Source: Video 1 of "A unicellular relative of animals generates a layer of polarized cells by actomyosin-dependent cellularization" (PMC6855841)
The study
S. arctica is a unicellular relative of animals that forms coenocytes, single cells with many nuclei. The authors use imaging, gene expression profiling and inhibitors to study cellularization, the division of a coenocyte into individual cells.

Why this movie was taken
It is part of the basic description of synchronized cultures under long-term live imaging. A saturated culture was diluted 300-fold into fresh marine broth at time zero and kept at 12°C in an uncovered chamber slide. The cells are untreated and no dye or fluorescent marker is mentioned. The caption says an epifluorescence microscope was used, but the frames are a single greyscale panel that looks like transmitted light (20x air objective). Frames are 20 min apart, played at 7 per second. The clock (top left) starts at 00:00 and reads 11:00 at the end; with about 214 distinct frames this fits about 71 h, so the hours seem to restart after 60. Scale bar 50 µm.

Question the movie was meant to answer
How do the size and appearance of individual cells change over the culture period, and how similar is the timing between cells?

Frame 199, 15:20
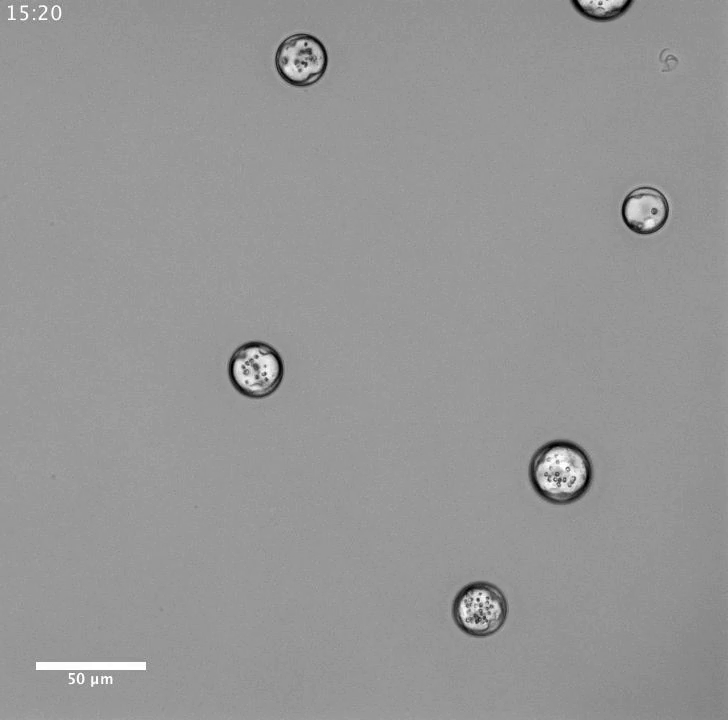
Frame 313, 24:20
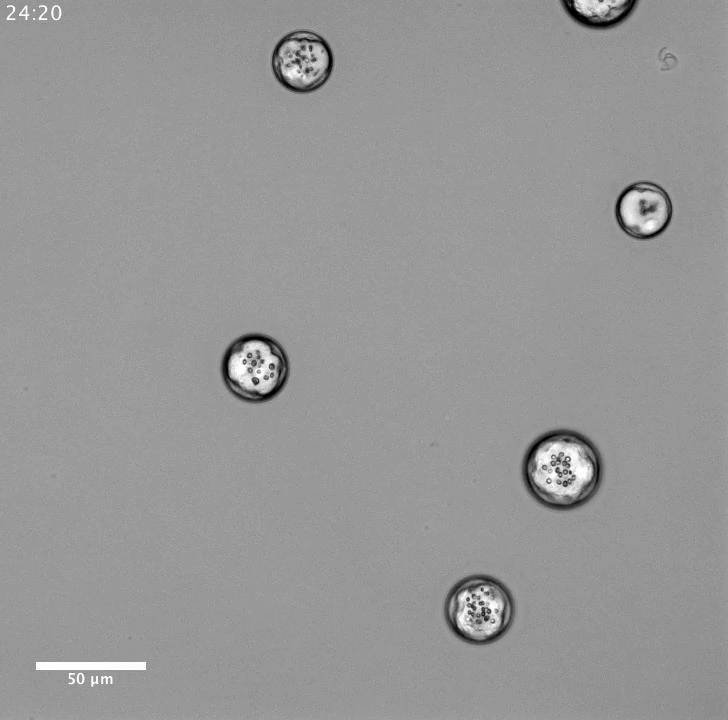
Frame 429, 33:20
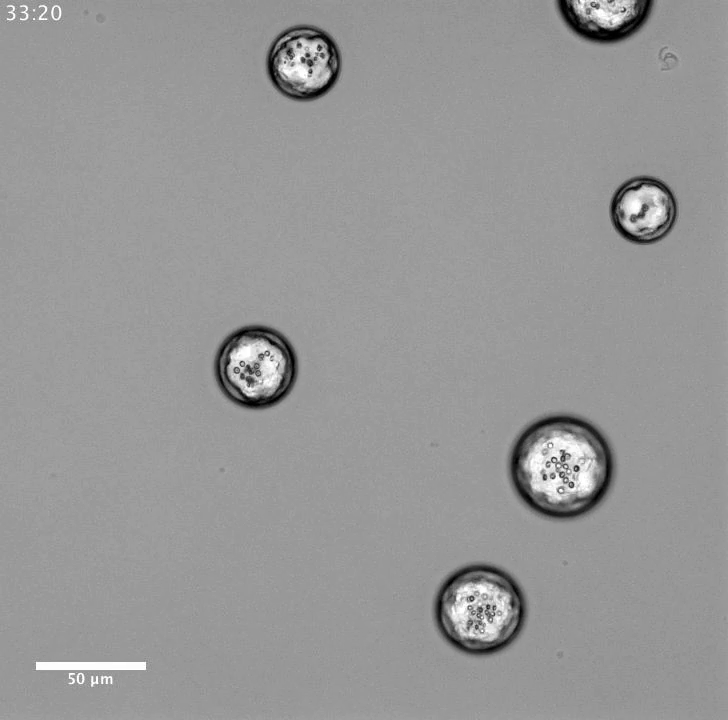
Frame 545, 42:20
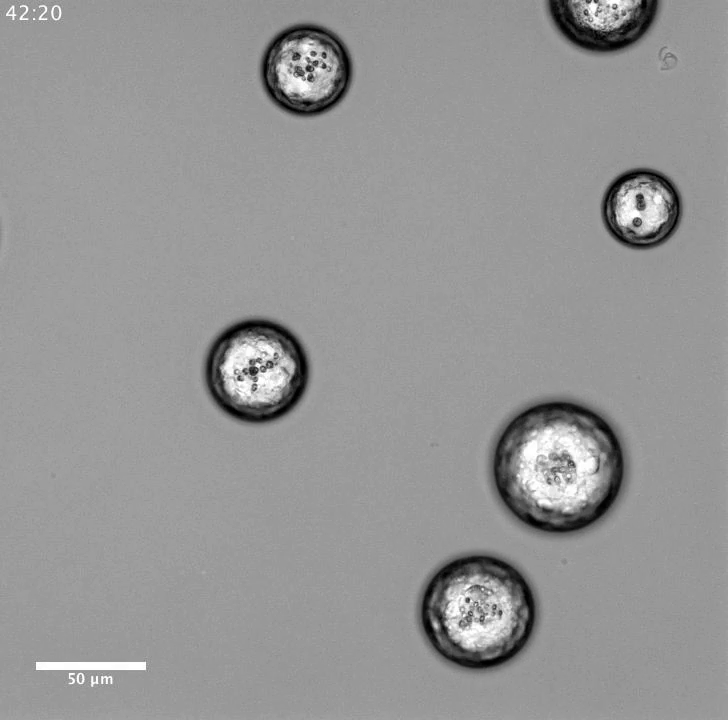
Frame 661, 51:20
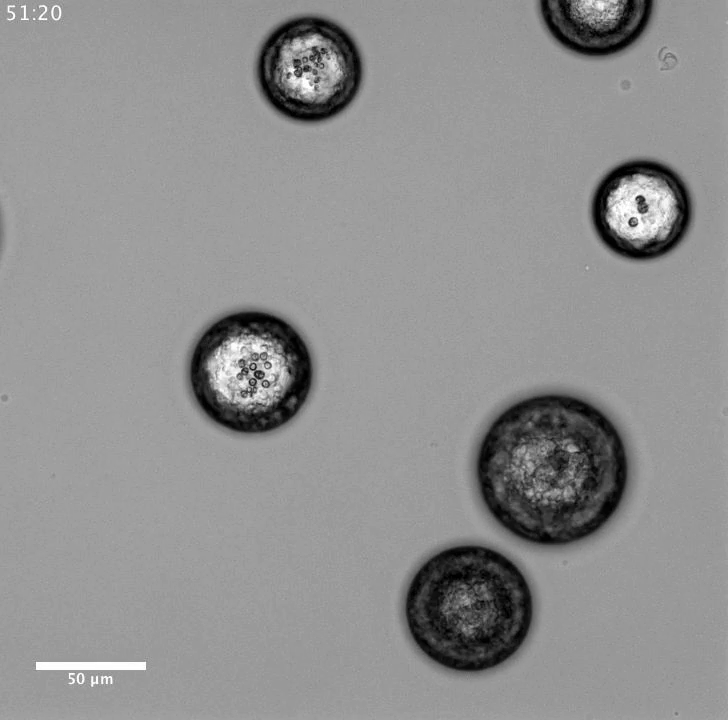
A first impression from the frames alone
Dark inclusions stay in a central cluster and in focus while the cell rim defocuses, as if settled at one pole of the clear interior. Early on, inclusions spread to the rim in several cells. From about 24:20 they sit centrally, and in the largest cell the cluster stays about 20 to 25 µm wide while the cell widens from about 36 to 59 µm. Many inclusions remain sharp while the rim becomes thick and blurred, so they probably lie near a fixed focal plane close to the chamber floor, not at the cell's mid-height. Free particles that sink in a spherical fluid space would gather at its lowest point and appear central from above. This would argue for bodies denser than the surrounding fluid, such as polyphosphate-like or protein granules, and against lipid droplets, which would normally float. Tethering near the cell centre is an alternative.

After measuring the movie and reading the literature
Cell granules stay near a low focal plane
In all five cells measured, the dark bodies that could be scored were sharper than the swelling cell's outer edge at 36 hours, which suggests, without a depth scan, that they lie low in the cell; whether they sank there or are held there is untested.

Untested first: no z-stack, inversion, staining or fast imaging exists in these files, so the bodies' height is inferred and the cause of their position is unknown. The one accidental focal series, the LatA panel of Video 6, looked supportive by eye but did not measure clearly: rims sharpened in 3 of 4 cells and fine detail peaked then fell in only 1 of 4.

Growing Sphaeroforma arctica coenocytes have a bright interior with dark bodies about 2-3 µm across. The reader saw them stay central and sharp while the rim blurred, and proposed that they had sunk.

The focus part holds in Video 1. A debris mark kept constant sharpness for 48 h, while the outer edge blurred with growth in 5 of 5 cells. At 36 h the scored bodies were sharper than the rim in 5 of 5; at 24 h in 4 of 5, since in cell B both were equally blurred. On an inverted microscope, with cells on the floor, this suggests that scored bodies lie low. The scoring favours sharp bodies, and the number missed is unknown. Ring thickness by itself is no evidence, because it scales with the cell.

Video 2, focused near the equator, shows a blurred central group in the one cell examined closely, consistent with bodies off the mid-plane. But some frames also show up to about ten sharp bodies, so not all lie low, and one of its cells has an off-centre group.

The geometry was overstated. Relative distance from the centre fell clearly in 3 of 5 cells (B, D, E), and not steadily. The cluster widened in 4 of 5 cells, and relative to the bright window it shrank clearly only in the largest.

Sinking is plausible but unproven. A thermally spread sediment would need only 20-125 kg/m3 excess density, but free bodies should then reshuffle within minutes. Late in growth the pattern persisted for an hour in 3 of 5 cells (A, B, C), and stayed above unrelated-time values in the other two. Fixed texture adds to these values, yet the frames of B and C show the same thing. Such bodies are probably held. Off-centre groups in inhibitor-treated cells do not fit simple sinking either.

Figure 1 and its supplement, the figures for this experiment, plot size and timing and do not mark the bodies. The nearest other paper opened, PMC13710129, gave no match for relevant words. What remains new is modest: scored bodies in five cells probably lie low. Dense granules settling in cells would be an ordinary kind of event.

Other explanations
1. Held low: stuck to, or embedded in, cytoplasm or a viscous medium, about 0.4. For: hour-long persistence in A, B, C, off-centre groups under LatA and blebbistatin. Against: rearrangement early on and in D, E. This and passive settling may act in turn.
2. Optical selection: bodies at all heights, with only those near focus scored and peripheral ones hidden by the ring, about 0.25 as the main explanation. For: ring scales with R, window-normalised spread nearly unchanged in 4 of 5, sharp mid-plane bodies in Video 2. Against: the blurred central group in Video 2.
3. Tethered at the geometric centre, about 0.1. Against: at R 30 µm the centre should be about 20 µm from the plane that gave sharp rims at R 9-10 µm.
4. Buoyant at the top, about 0.05: would be farther from focus than the rim. Video 2 alone cannot tell above from below.
5. Focus following the bodies: excluded by constant debris sharpness.
Composition (polyphosphate, protein, lipid) cannot be told; a held body says nothing about density.

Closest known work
Nearest opened: PMC6855841 (source): same cells and movie; passages read do not discuss the bodies. 
PMC13710129 (opened by word search): S. arctica cellularization with volume EM; no match for vacuole, lipid droplet, granule, electron-dense, inclusion or gravity, and its figures were not viewed. 
Left as new after these: only the focus-based suggestion that scored bodies lie low in five cells. 
Not opened, abstract openings only: PMC8963540 (sedimentation of whole Sphaeroforma cells), PMC6013282 (S. arctica coenocytic growth, nuclear cycles; the likeliest place for an earlier description of the central space), PMC7332688 (polyphosphate granules in algal vacuoles). 
Dense granules settling in cells (plant statoliths) is established knowledge, not checked here.

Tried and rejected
Spot detection missed or added bodies, so no body counts are claimed. A check returned nothing; checks failed with script errors. Centroid offset (mostly under 1.5 µm) cannot separate settling from central tethering. LatA focus-drift measures were inconclusive: rim width fell in 3 of 4 cells, unchanged overall in the small one, and fine detail clearly peaked and fell in 1 of 4. Pattern correlations include fixed texture and a translation search. Apparent body size depends on focus, so no growth is claimed. My first version understated that cell A also persists and chose a favourable start bin for C; both corrected.

